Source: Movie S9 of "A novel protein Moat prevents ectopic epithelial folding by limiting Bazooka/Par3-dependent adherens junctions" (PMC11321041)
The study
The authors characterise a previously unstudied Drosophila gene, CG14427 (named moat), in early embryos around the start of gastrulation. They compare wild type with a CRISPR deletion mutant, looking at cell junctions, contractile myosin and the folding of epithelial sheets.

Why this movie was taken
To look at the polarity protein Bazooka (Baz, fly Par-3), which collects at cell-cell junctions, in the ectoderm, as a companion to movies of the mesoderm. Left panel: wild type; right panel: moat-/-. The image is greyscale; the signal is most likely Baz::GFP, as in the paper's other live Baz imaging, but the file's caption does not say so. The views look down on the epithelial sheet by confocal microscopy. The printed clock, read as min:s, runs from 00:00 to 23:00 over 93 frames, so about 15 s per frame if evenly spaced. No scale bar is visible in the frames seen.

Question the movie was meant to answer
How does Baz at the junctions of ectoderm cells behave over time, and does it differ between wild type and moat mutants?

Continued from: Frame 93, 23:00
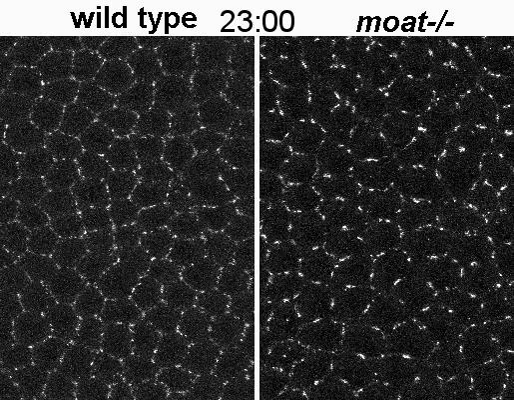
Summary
Bazooka (Baz) oligomerises on the lateral membranes of ectoderm cells. In other work, it positions cadherin–catenin clusters that become adherens junctions. At 00:00, both sheets carry small, separate Baz clusters, and mutant outlines are somewhat fuller.

Wild-type cells then add fine puncta until their borders are as well covered as the mutant's by about 05:00 and mostly traceable by 15:00–19:00. From about 14:00 the puncta become fewer and larger, and from about 19:00 borders of one orientation hold about a quarter more Baz than the others.

Mutant cells concentrate Baz into dots and short bars from about 06:00, leaving dim stretches. These clusters keep enlarging to 23:00, fast at first and slowly after about 13:00, while reshaping at the same sites. Moat is therefore not needed for Baz to reach junctions, but probably for spreading it evenly. The tissues also deform differently: mutant cells widen from about 10:00 to 19:00, ending roughly a third larger or more, while wild-type cells return to near their starting size. I saw no clear neighbour exchange.

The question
The movie answers partly. Wild-type Baz progresses from scattered puncta to beaded, nearly continuous outlines (15:30–18:30), then to fewer, larger beads with an edge bias (19:30–23:00). Mutant Baz becomes coarse, bright and discontinuous (06:00 onward) and remains so. The difference in organisation is clear in these two embryos, and mutant ectoderm does not visibly lose junctional Baz.

The movie does not show why. One embryo per genotype, unverified age and region matching, focal depth and display scaling limit the comparison. Stretching of mutant cells could thin Baz along their borders, but the gaps appear before most of it. Molecular turnover cannot be judged by eye.

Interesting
1. Continuity reverses between genotypes near 05:00. Mutant interiors darken while the average signal stays constant, so the clusters probably draw on a diffuse pool. Moat may restrain this so that small clusters can fill the border. I am fairly confident of the pattern, less of the cause. Test: age-matched z-stacks measuring cluster size and border coverage, plus moat rescue.

2. Coarse clusters are not clearly longer-lived. Bright sites last longer in the mutant only in the first six minutes (about 70% against 45% after two minutes); later about half remain in both. Moat may thus limit how much Baz a site gathers rather than how long it lasts. Confidence is moderate, because site persistence is not molecular turnover. Test: FRAP of Baz, with two-colour Baz and E-cadherin imaging.

3. Wild type develops planar polarity that the mutant lacks or shows only weakly in another orientation. This could be the Baz polarity of germband extension, known on borders running along the head–tail axis (PMC11756375). The mutant widening and drift resemble the pull of the invaginating mesoderm on ectoderm (PMC11081494), so the embryos may differ in age, region or mechanics. I am confident of the wild-type bias, less of its link to moat. Test: axis-marked, age-matched embryos with myosin and Baz measured by edge angle.

